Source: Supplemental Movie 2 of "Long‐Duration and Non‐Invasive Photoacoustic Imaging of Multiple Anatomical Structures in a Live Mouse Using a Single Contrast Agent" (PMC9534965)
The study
The authors inject a human IgG4 isotype control antibody (about 147 kDa, no specific target) carrying the near-infrared dye sulfo-Cy7.5 into living mice, and test it as a contrast agent for photoacoustic imaging.

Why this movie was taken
It accompanies the ear time series by optical-resolution photoacoustic microscopy. An athymic nude mouse, under isoflurane at 37 °C, receives about 0.2 µL of antibody (20 mg/mL) in the ear. Red should be blood (559 nm, label-free) and green the dye-labeled antibody (780 nm); these colours are inferred from the paper's figures. Single panel, close-up, with time printed above, from pre-injection to 3 hours. The methods list scans at 3, 15, 30, 60 and 180 min, each taking 220 s. Scale bar 25 µm.

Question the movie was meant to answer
Where does antibody signal appear relative to blood in this region, and how does it change over time under anesthesia?

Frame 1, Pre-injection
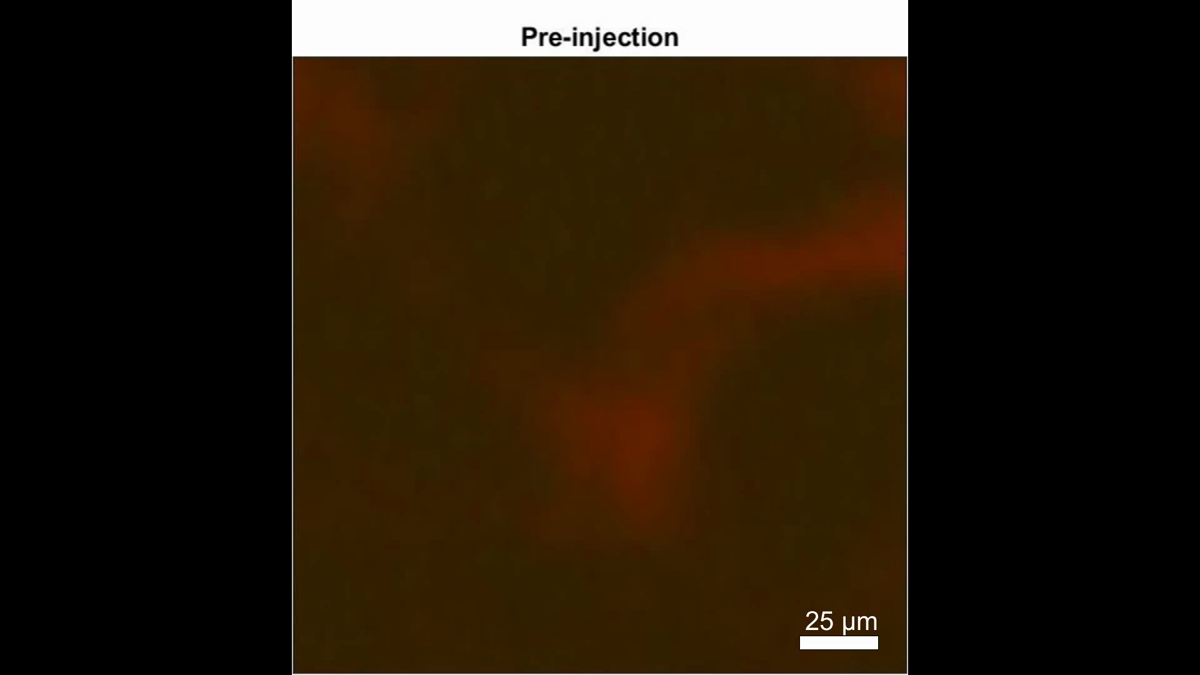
The tissue is living mouse ear skin, where small vessels run through a collagen- and hyaluronan-rich dermis drained by blind-ended lymphatics. Red cells make the vessels visible without a label, because their haemoglobin absorbs the 559 nm pulse and emits ultrasound. A microvessel roughly 15-20 µm wide, the size of a small arteriole or venule, crosses this field of about 200 µm, bends, and runs into a broader blood-rich patch, perhaps a branch point or a segment diving in depth. Fainter blood signal at two corners suggests neighbouring vessels.

The antibody has not been given, and the 780 nm channel shows only a diffuse, structureless background, so the skin has no obvious native absorber that mimics the dye here. This is the baseline against which later signal must be judged.

The experiment asks where a 147 kDa IgG4 with no specific target goes once placed in the ear. From other work, IgG this large crosses continuous endothelium slowly, spreads through matrix hindered by collagen and hyaluronan, and leaves tissue mainly through lymphatics. If the dose is deposited in the dermis, antibody would therefore be expected first between vessels; signal tracing the blood vessel would instead suggest entry into the circulation or binding along its wall.

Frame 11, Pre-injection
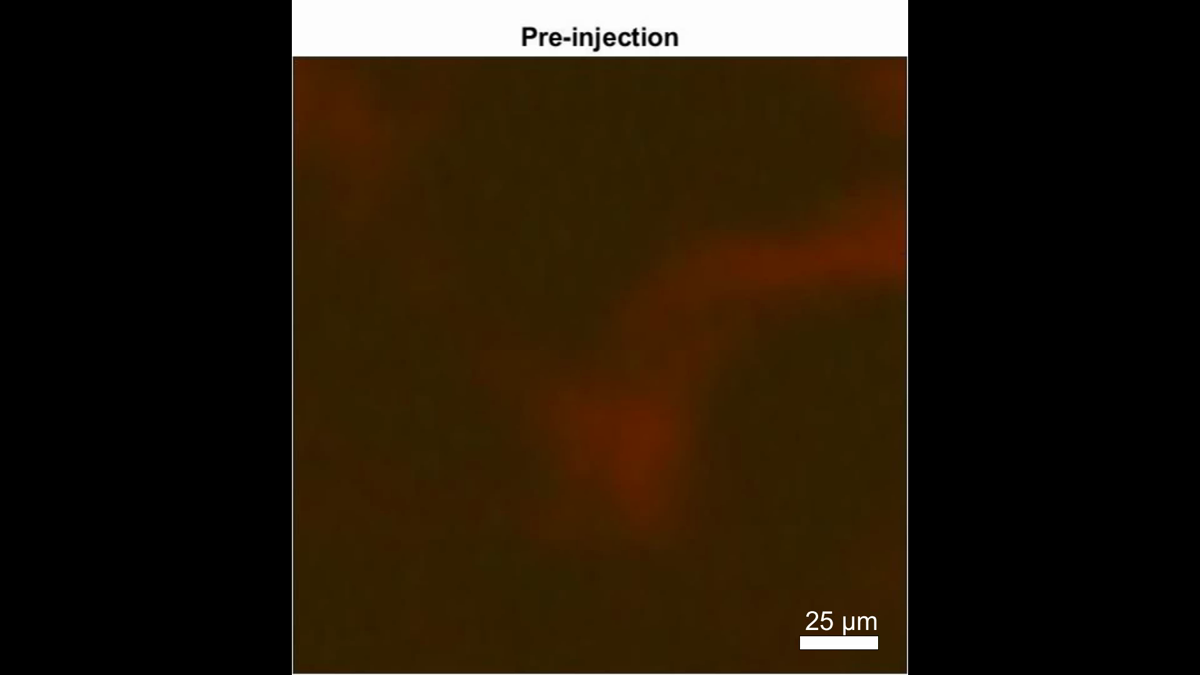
The ear is still at baseline: blood fills the same bent microvessel and the broader patch it joins, and no antibody signal has appeared above the 780 nm background. The clock has not advanced, and this is most likely one pre-injection scan held on screen, so the unchanged picture cannot be taken as proof that flow, vessel tone or oxygenation stayed constant.

A scan takes 220 s, far longer than a red cell needs to cross a field of about 200 µm at typical microvessel speeds known from other work (roughly a millimetre per second). The haemoglobin signal therefore marks where blood sits in the vessel and says nothing about single cells or flow direction, which is why arteriole and venule cannot be told apart here. Antibody dynamics can only be judged from the first scan after injection.

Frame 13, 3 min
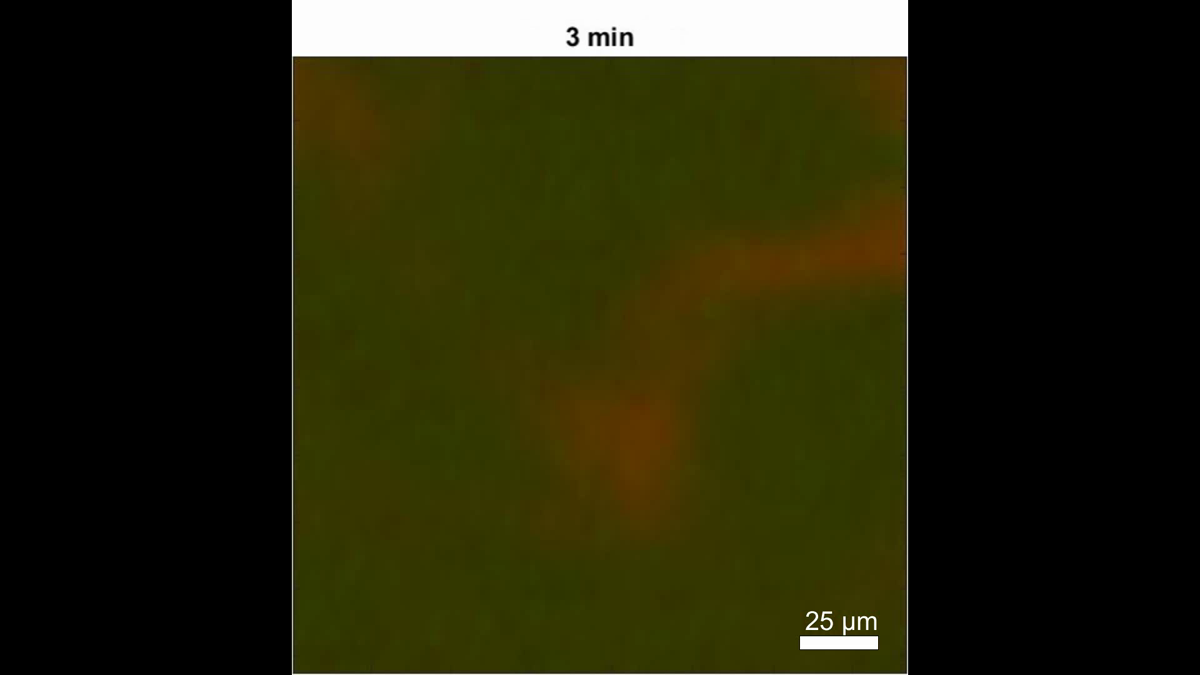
The antibody has not visibly reached this patch of skin within 3 min. The 780 nm signal has risen, but by the same amount everywhere, over the blood vessel and between vessels, with no front, gradient or channel. The companion wide-field movie of the same ear shows an identical level in skin several hundred µm farther from the deposit, so the rise is most simply a baseline or display shift between the scans. Dilute antibody spread perfectly evenly would be a weaker explanation.

The antibody itself is close by. In that wider view the deposit lies roughly 0.4-0.5 mm away, and a swollen channel about 100 µm wide, free of blood and already full of antibody, passes some 50 µm outside this field. IgG diffusing through matrix at roughly 10 µm²/s, a typical value from other work, would cover under 100 µm in 3 minutes, so injection pressure and bulk flow along a channel, probably a lymphatic, must have carried it that far.

The haemoglobin picture is the same as before injection in every measurable respect, with no displacement at all. A live ear rarely stays so still through an injection, so one blood image is probably reused here, and it cannot show whether injection compressed or dilated the vessel.

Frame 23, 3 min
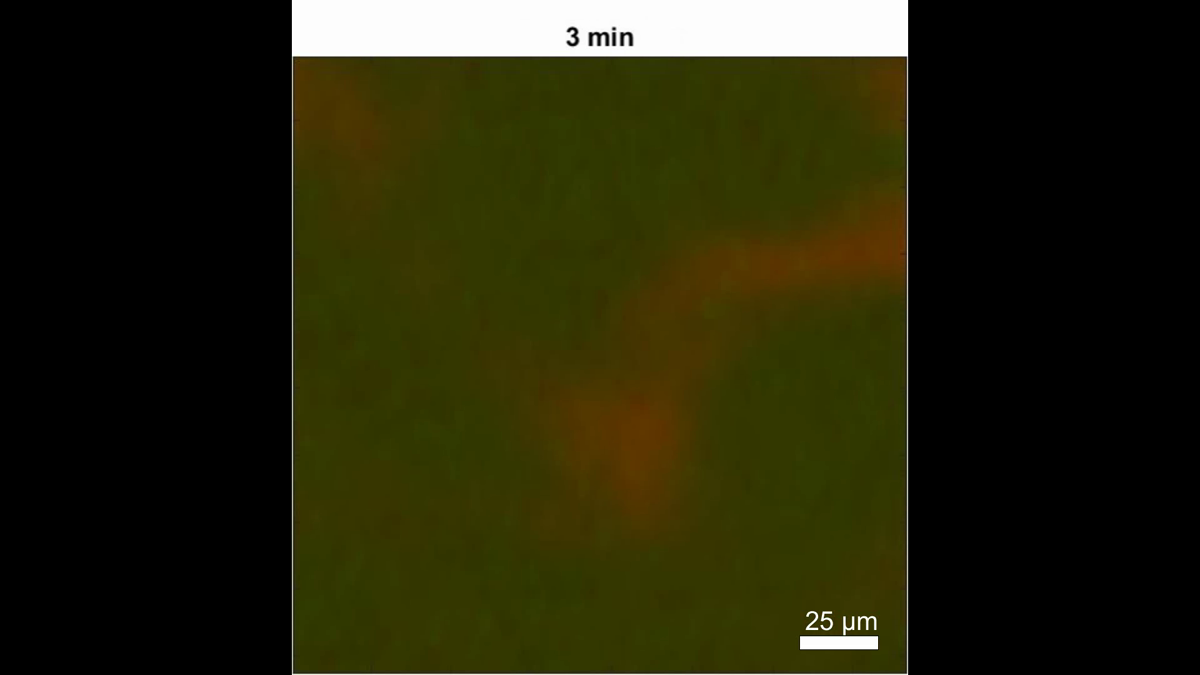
The ear tissue shows no new event: the blood-filled microvessel, its broader patch and the even 780 nm background are unchanged, and the clock still reads 3 min. This is almost certainly the same scan held on screen, so it does not show that antibody is stationary nearby or that blood flow is steady.

A full scan takes 220 s, about as long as the time since injection. Fluid movement through the matrix or along a channel could therefore begin and end within one scan without being resolved.

The next scan should help separate the explanations. Antibody spreading through matrix from the deposit should raise the signal between vessels or form a gradient, whereas lymphatic transport would probably outline a channel that lacks haemoglobin. A uniform level that stays flat would confirm a background shift.

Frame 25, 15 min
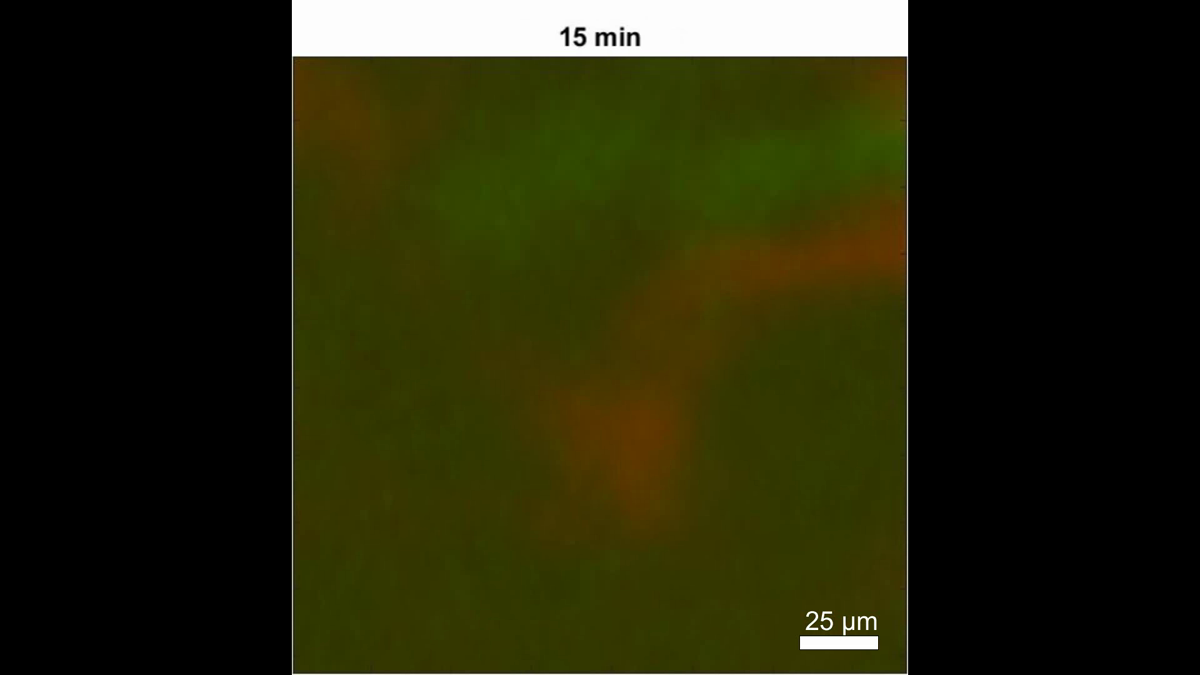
Antibody has now collected along a path of its own in the dermis. Between 3 and 15 min the 780 nm signal rises in a patchy band, about 20-25 µm wide beside the blood vessel and about 35 µm wide farther on, running roughly 30 µm from the vessel centre to centre and continuing past its bend. The band lacks a matching haemoglobin signal, so the antibody is not travelling in this vessel's blood or coating its wall.

The companion wide-field movie shows where it comes from. At this time the band is a side branch of the large channel that was already full of antibody at 3 min. The skin around the band stays at background, so uptake from local matrix is unlikely, and antibody probably entered sideways from the trunk. Diffusion in still lymph, faster than in matrix, or pressure in the loaded trunk could move it about 200 µm in 12 minutes. Free diffusion through matrix would instead have blurred so narrow a band. A lymphatic side branch is therefore likely, though there is no lymphatic marker.

Elsewhere the signal stays flat, which supports reading the even rise at 3 min as a background shift. The haemoglobin image is again identical, so it says nothing about the vessel's own response.

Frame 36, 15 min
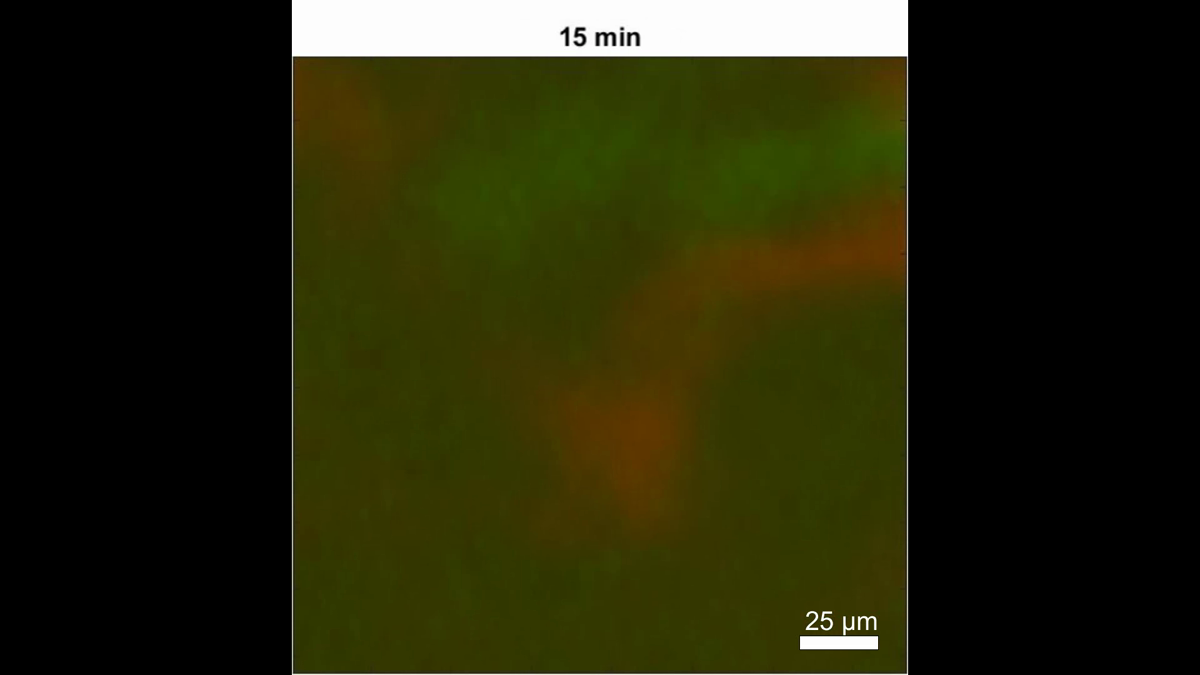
The antibody holds the same patchy band beside the blood vessel and the clock still reads 15 min, so this is most likely one scan held on screen. It cannot show whether antibody is still entering or leaving the band.

The layout bears on what the band is. Where it runs beside the vessel the two facing edges are about 10 µm apart, so antibody in the loose matrix around the vessel would be a fair alternative. The band carries straight on where the vessel bends away, however, which argues against a simple perivascular sleeve.

The weaker stretch midway along the band could be uneven filling of a lymphatic or a segment dipping out of focus; this scan cannot tell which. The far end is about as strong as the stretch beside the vessel, so the signal gives no direction by itself. With no specific target for this IgG4, specific binding is unlikely to hold it there. Later scans should show clearance if the band is draining, or persistence if antibody is trapped or still being supplied.

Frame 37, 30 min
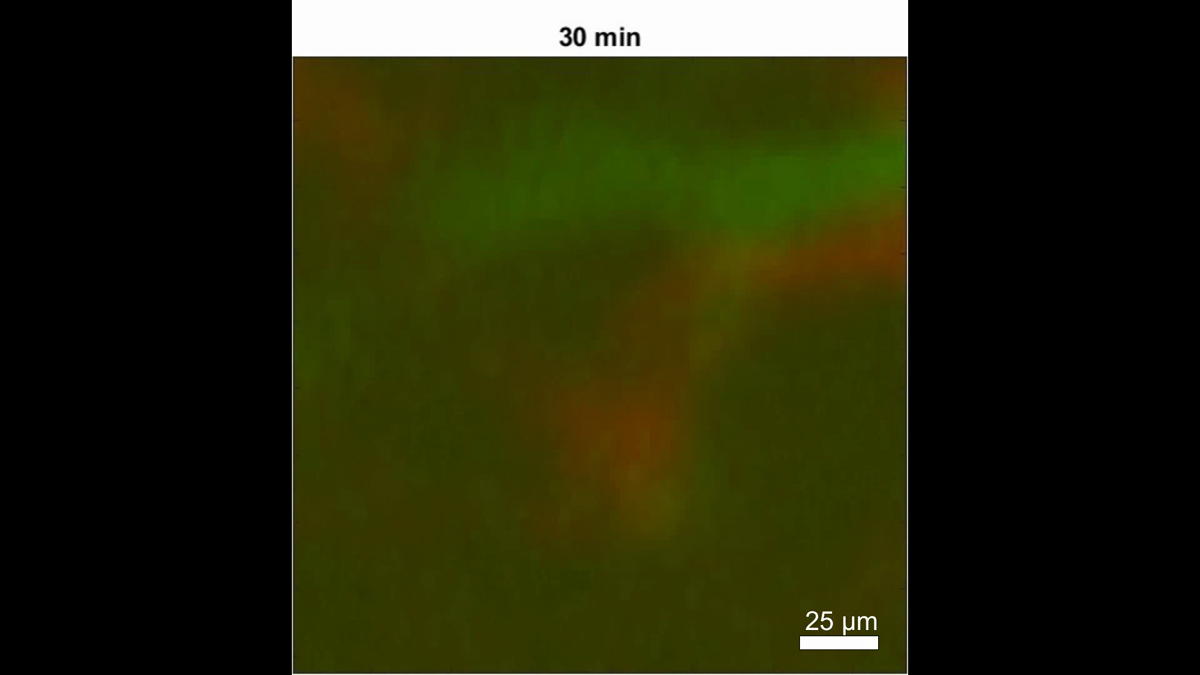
Antibody is still accumulating in its route near the blood vessel, so supply exceeds removal between 15 and 30 min. The 780 nm band is about 1.5-2 times stronger above background and its weak midway stretch has largely filled, which favours earlier uneven filling over a fixed dip out of focus. The signal is highest on the side toward the antibody-filled trunk, as expected if the trunk supplies it.

A second, fainter path has appeared in two pieces. One leaves the band as a streak about 15-20 µm wide at the vessel's bend; the other is a small patch near the far end of the blood-rich area, with near-background tissue between them. A thin or deeper channel linking the two is the likely reading, but this scan does not show the link.

The overlap with blood needs care. The whole antibody pattern has shifted by several µm since 15 min, as have the round, probably follicular spots in the wide-field movie, while the haemoglobin image has not moved at all. The blood image was therefore probably not renewed, and whether the new path crosses the vessel or follows it is uncertain. Perivascular seepage is a fair alternative for this path, more than for the main band.

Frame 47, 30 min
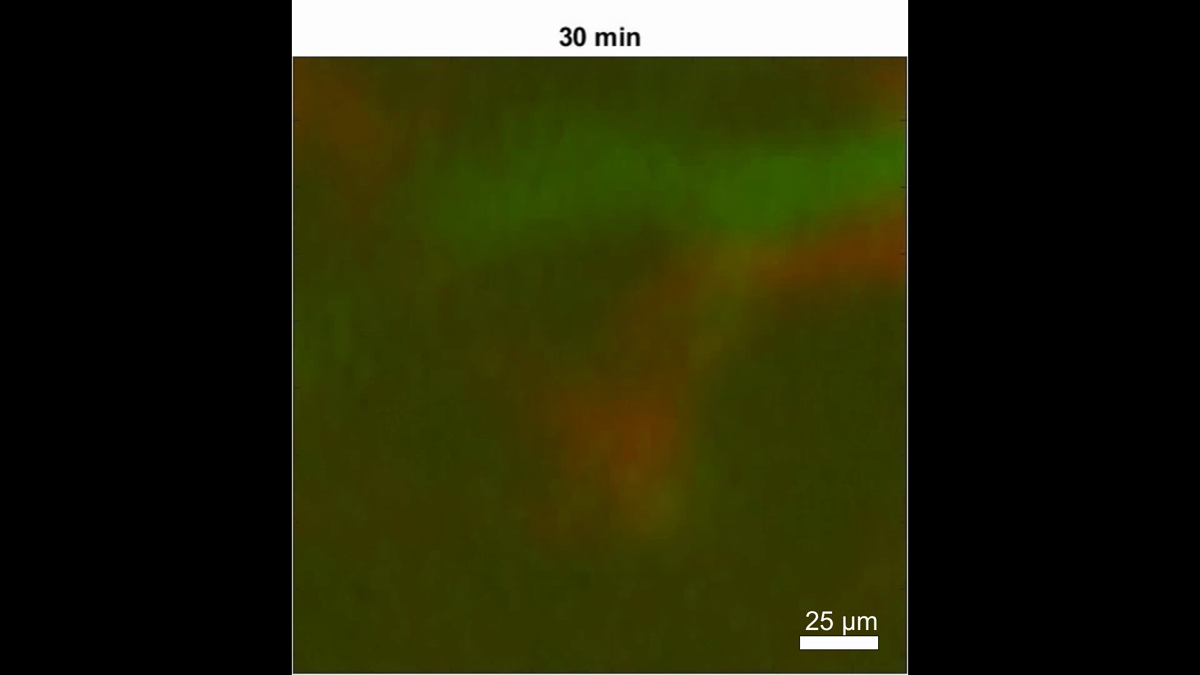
The antibody shows no new movement: the main band, the fainter two-piece path at the blood vessel's bend and the vessel itself are unchanged, and the clock still reads 30 min. This is most likely the same scan held on screen, so it does not show that filling has stopped.

The distribution within this scan is still informative. The 780 nm signal is strongest where the band enters from the antibody-filled trunk, falls by about a third to a half past the bend while the band keeps a width near 30 µm, then fades out inside the field. A blind-ended initial lymphatic filling from its trunk could look like this, but so could a channel leaving the focal plane or antibody spreading into looser matrix. The gradient alone cannot prove flow direction, because signal depends on the channel's depth and thickness as well as antibody concentration. The 780 nm signal also follows the dye, so it represents intact antibody only while the two stay linked.

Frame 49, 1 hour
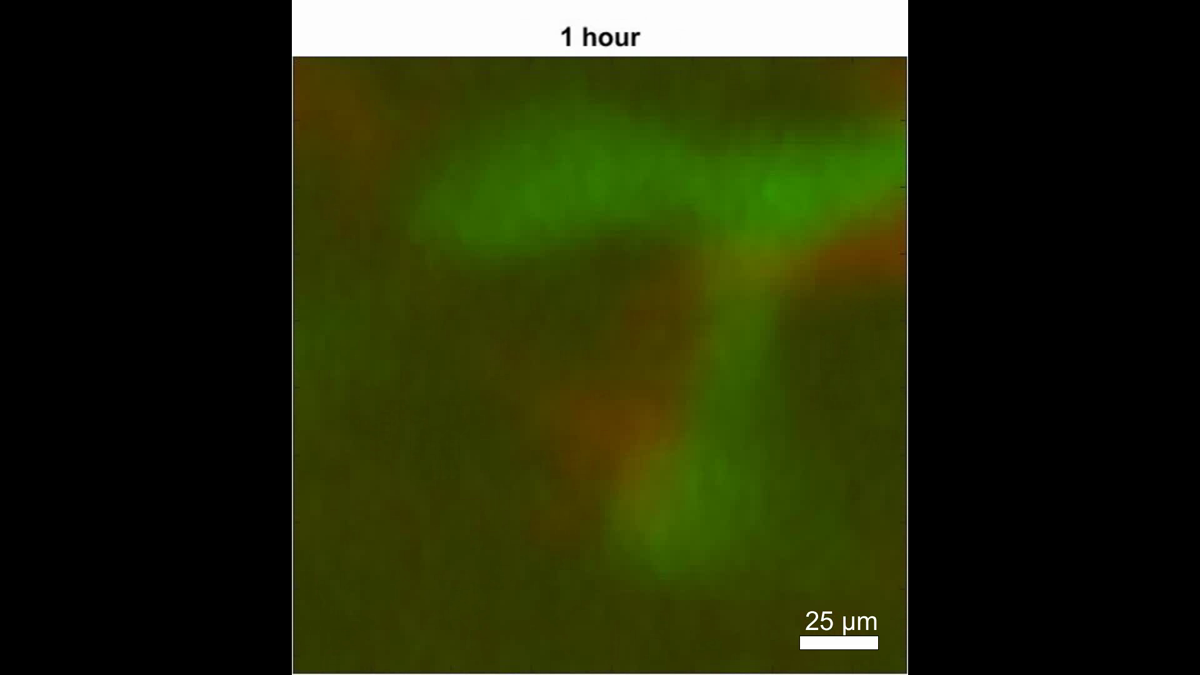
The antibody is still building up at 1 hour, and the channels holding it now look like a small branched network of initial lymphatics. The main band has roughly doubled in signal and ends in a defined, rounded tip where it previously faded out. The two faint pieces have joined into a continuous branch, with a neck about 25 µm wide and a bright core of about 45 µm at a second blunt end. A dimmer fringe widens that end to about 80 µm on the side away from the blood-rich patch. Mouse ear skin has blind-ended initial lymphatics (PMC3581585), though no lymphatic marker confirms them here.

Tissue between the branches stays near background, whereas free diffusion over 30 minutes should have blurred these edges. Seepage along the vessel is harder to rule out. Tissue landmarks have moved by about 25 µm since 3 min and the haemoglobin image has not, so the apparent gap between this branch and the vessel is within the registration error.

The ends became prominent later than the stretch near the trunk, with little antibody in the surrounding matrix, so backfilling from the loaded trunk is the better guess than slow local uptake. In mouse skin the valves sit where capillaries meet precollectors (PMC12648505), so they need not stop backflow within the capillary network itself.

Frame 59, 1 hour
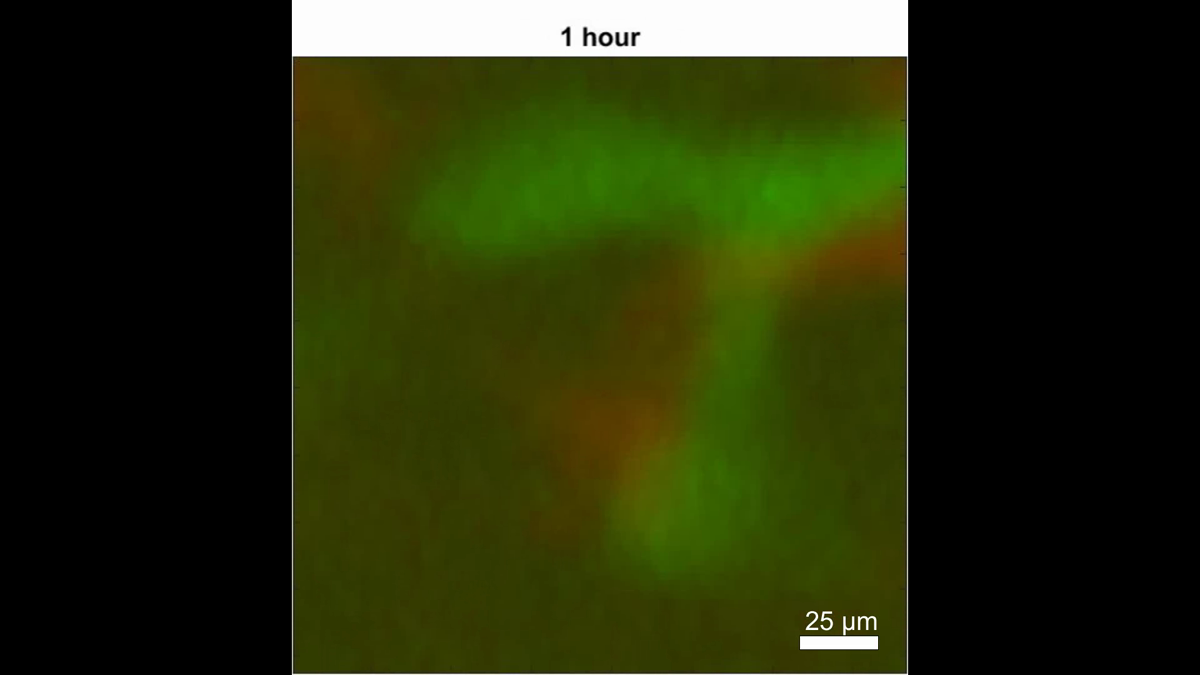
The antibody stays in the same two arms beside the blood vessel and the clock still reads 1 hour, so this is most likely one scan held on screen. It gives no evidence on whether the channels are still filling or have begun to drain.

One caution on the branched network I described: the arms seem to join at the vessel's bend, but overlap in this view could also be two channels passing at different depths. A true junction is still the simpler reading, because the second arm appeared after the first and extends from it.

The blunt ends are broader than the stretches leading to them, and the 780 nm signal is strongest near the apparent junction. That fits antibody pooling in distensible initial lymphatics, though channel thickness and focus also shape the signal. The 3-hour scan should discriminate: falling signal would indicate drainage exceeding supply, while blurring edges would suggest antibody leaking or diffusing into matrix.

